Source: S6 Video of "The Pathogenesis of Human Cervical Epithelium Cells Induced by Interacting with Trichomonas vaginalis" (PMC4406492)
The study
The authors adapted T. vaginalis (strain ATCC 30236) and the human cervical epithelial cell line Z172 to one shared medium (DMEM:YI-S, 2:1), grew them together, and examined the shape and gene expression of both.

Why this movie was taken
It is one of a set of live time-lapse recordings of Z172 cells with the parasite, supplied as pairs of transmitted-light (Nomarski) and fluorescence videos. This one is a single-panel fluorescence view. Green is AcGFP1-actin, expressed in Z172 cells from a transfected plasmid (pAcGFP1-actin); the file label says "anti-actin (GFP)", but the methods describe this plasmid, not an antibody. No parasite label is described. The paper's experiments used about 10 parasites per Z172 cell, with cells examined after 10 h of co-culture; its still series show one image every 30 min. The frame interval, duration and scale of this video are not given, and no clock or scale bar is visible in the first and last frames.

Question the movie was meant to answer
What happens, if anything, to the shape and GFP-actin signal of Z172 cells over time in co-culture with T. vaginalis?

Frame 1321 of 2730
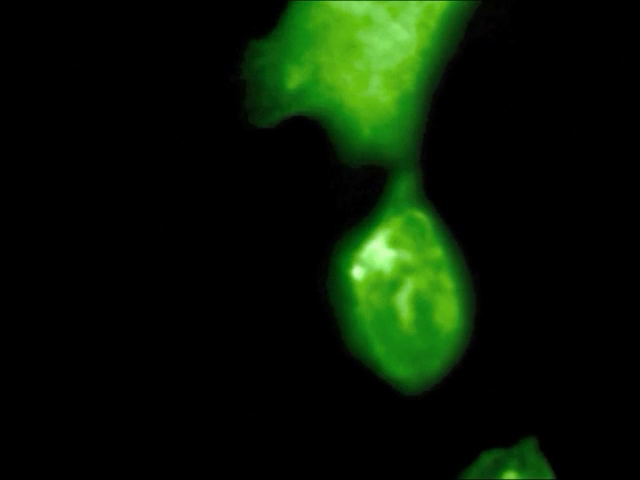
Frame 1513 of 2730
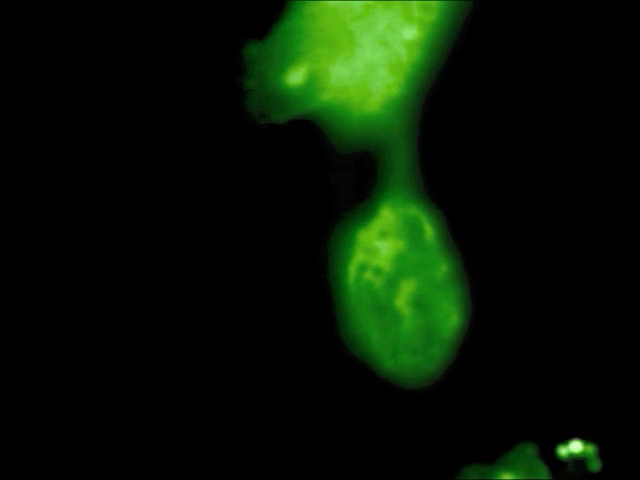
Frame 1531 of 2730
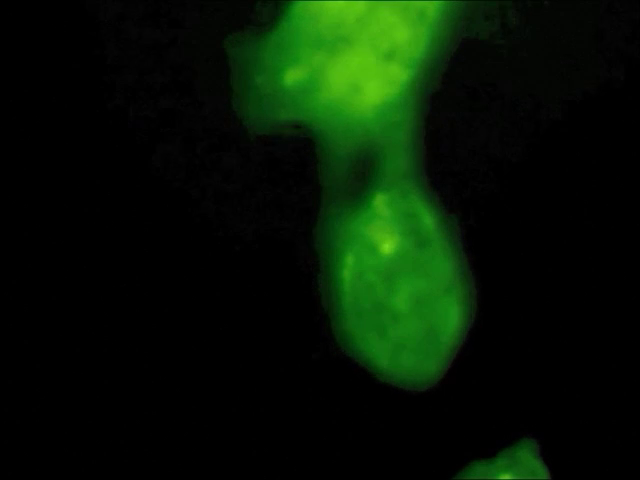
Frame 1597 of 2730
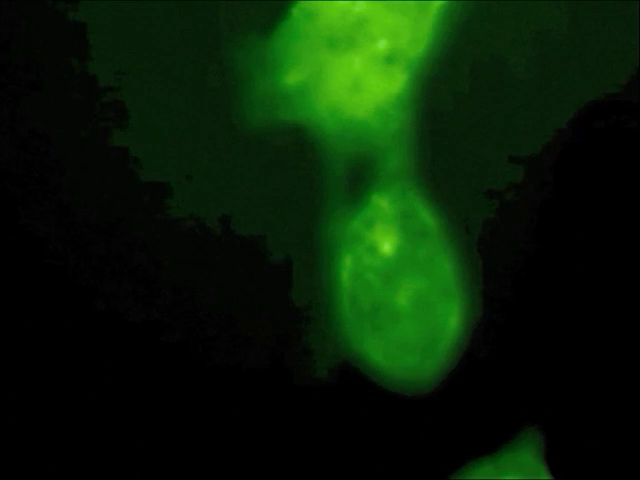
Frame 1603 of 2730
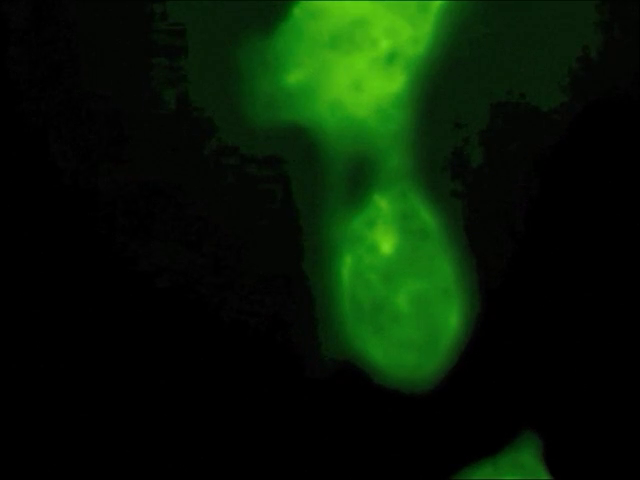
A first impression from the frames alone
One inner actin rod stays in place for about 1,600 frames and is among the last structures to fade. The notes call this an inner strand, a short rod, a deep patch and an inner rod at different times. In the fixed close-ups it occupies nearly the same spot at 1135-1512 (forked or hooked strand), 1587-1738 (faint patch), 1885-2215 (straight vertical rod), 2341-2545 (isolated rod) and barely at 2719. The cortex and the dense shoulder mass are dismantled around it. Ordinary filaments turn over quickly, so a structure that survives cortical breakdown and loss of soluble signal suggests unusually stable, crosslinked or aggregated actin. Stressed, ATP-depleted cells are known to form cofilin-actin rods, and overexpressed tagged actin can aggregate; which one applies here is a guess. A ridge of cytoplasm between two actin-poor compartments is the main alternative.

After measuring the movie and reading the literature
Inner actin streak persists; special stability unproven
In one dying human cell a bright inner actin streak keeps its place for most of the movie, but it changes shape, dims about as the cell edge does until the display begins to cut off faint signal, and has not been tested for molecular stability.

What cannot be tested comes first: these files hold no turnover, composition, depth or nuclear-marker data. Whether the streak is unusually stable actin is open.

What is seen, in one cell: a bright axial streak. In 366 of 366 kept frames from 901 on it stands above both flanks by more than 3 levels, and in 363 of 366 its peak lies at x=402-406 px, while the left side of the cell moves about 30 px. That part of the first reader's report stands.

It is not one unchanging rod. It begins as a branch of the shoulder actin mass, becomes a hook, and after frame 1521 is a fainter upper patch with little below. Its lower half falls to 7.8-7.9 levels at 1700-1900 and regrows to 20.7 by 2200-2300. A step between 1516 and 1521, shared by S2, S4, S5 and S6, shows that focus or settings changed there.

Nor does it clearly survive a dismantled cortex. Rod/right-cortex averages 0.99-1.07 in every block from 1521 to 2450. Against this, the ratio then averages 1.27 and 1.36, near the display floor, and the rod falls below 10 levels ten frames after the right cortex (2621 against 2611). The shoulder outlasts both. Also against a purely passive fade, rod and cortex keep 62% of their display value over 1951-2251, flanks 50-52%; absolute losses are similar, 29-36 levels. Without the display curve neither measure settles retention. Extreme late isolation is flank clipping.

The axial rod recurs in 0 of 2 other GFP movies, which appear to share one field. In S2 a focus persists at a junction of vacuoles confirmed in S1; comparable large vacuoles are not seen beside this streak.

The Nomarski partner shows a nucleolus-like body, a transient ring at 1671-1886 and a compact bright body from about 1966, roughly when the lower streak regrows. Registration is good to about 20 px, and one coincidence proves no cause.

The simplest inference is a remnant of contracted actin, or actin-rich cytoplasm around the nucleus, in a nearly motionless cell. Stable actin-cofilin rods under metabolic stress (PMC8635511), nuclear rods and GFP-actin rods are known elsewhere. The source paper prints the streak in Fig 4D without comment. What is left is a modest single-cell observation; FRAP, a nuclear marker and z-stacks would decide it.

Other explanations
1. Cofilin-actin rod or stable tagged-actin aggregate, cytoplasmic or intranuclear: about 18%. For: x fixed in 363 of 366 frames; fractional retention above flanks; marginally outlasts right cortex; overexpressed GFP-actin; dying cell. Against: branched and hooked origin, lower half lost and regrown, dims with the cortex to 2450. Decisive tests cannot be run.
2. Cytoplasm with soluble GFP-actin squeezed between nuclear lobes or vacuoles, no filament enrichment: about 20%. For: two darkening flanks; S2/S1 prove that dark GFP areas can be vacuoles. Against: before 1515 the ridge is 30-50% above flanks in display units and continuous with a bright actin mass; matching vacuoles not seen in S5.
3. Optical effect of the refractile body, or autofluorescence: about 5%. For: the body brightens as the lower half regrows. Against: the upper half is present long before and the ridge is longer than the body.
4. Pure display or codec artefact: about 2% for the ridge itself, present long before clipping; clipping does explain the extreme late isolation.

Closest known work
Nearest: PMC8635511 (passages opened): cytoplasmic actin-cofilin rods in Dictyostelium under metabolic stress, GFP-cofilin FRAP mobile fraction about 20%, hence stable; cites rods in ATP-depleted mammalian cells. Same: rod-like actin under stress. Differs: defined composition and FRAP; neither here.
PMC4406492 (opened): same cell, streak printed in Fig 4D, not discussed.
PMC5053997 (passages opened): stress-induced nuclear cofilin-actin rods and stable nuclear filaments in cultured mammalian cells. Same: possible nuclear site. Differs: stained and verified.
PMC12006845 (passages opened): GFP-actin expression gives nuclear rods in Drosophila follicles. Same: tag as possible cause. Differs: organism, no death.
PMC3877059 (abstract only): overexpressed wild-type cofilin-FP gives persistent rods in neurons, worsened by imaging photostress.
PMC9243388 (abstract only): nuclear invaginations.
Left as new: only the description, in one T. vaginalis-exposed cell, of an inner streak whose lower half goes and returns. No search hit described it.

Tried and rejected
Mutual-information registration of S5 to S6: scale 1.02-1.20 between fits, so only approximate overlay used. Bright-spot backtracking in Nomarski follows a local maximum and may swap ring edge for body at 1741-1886. Rod/flank ratio after about 2350: rejected, flanks clip. Null columns before 1515: contaminated by real structure. 'Rod and cortex fade identically to the end', from my first draft: withdrawn after the all-frame test. Frame-to-time conversion: not attempted.

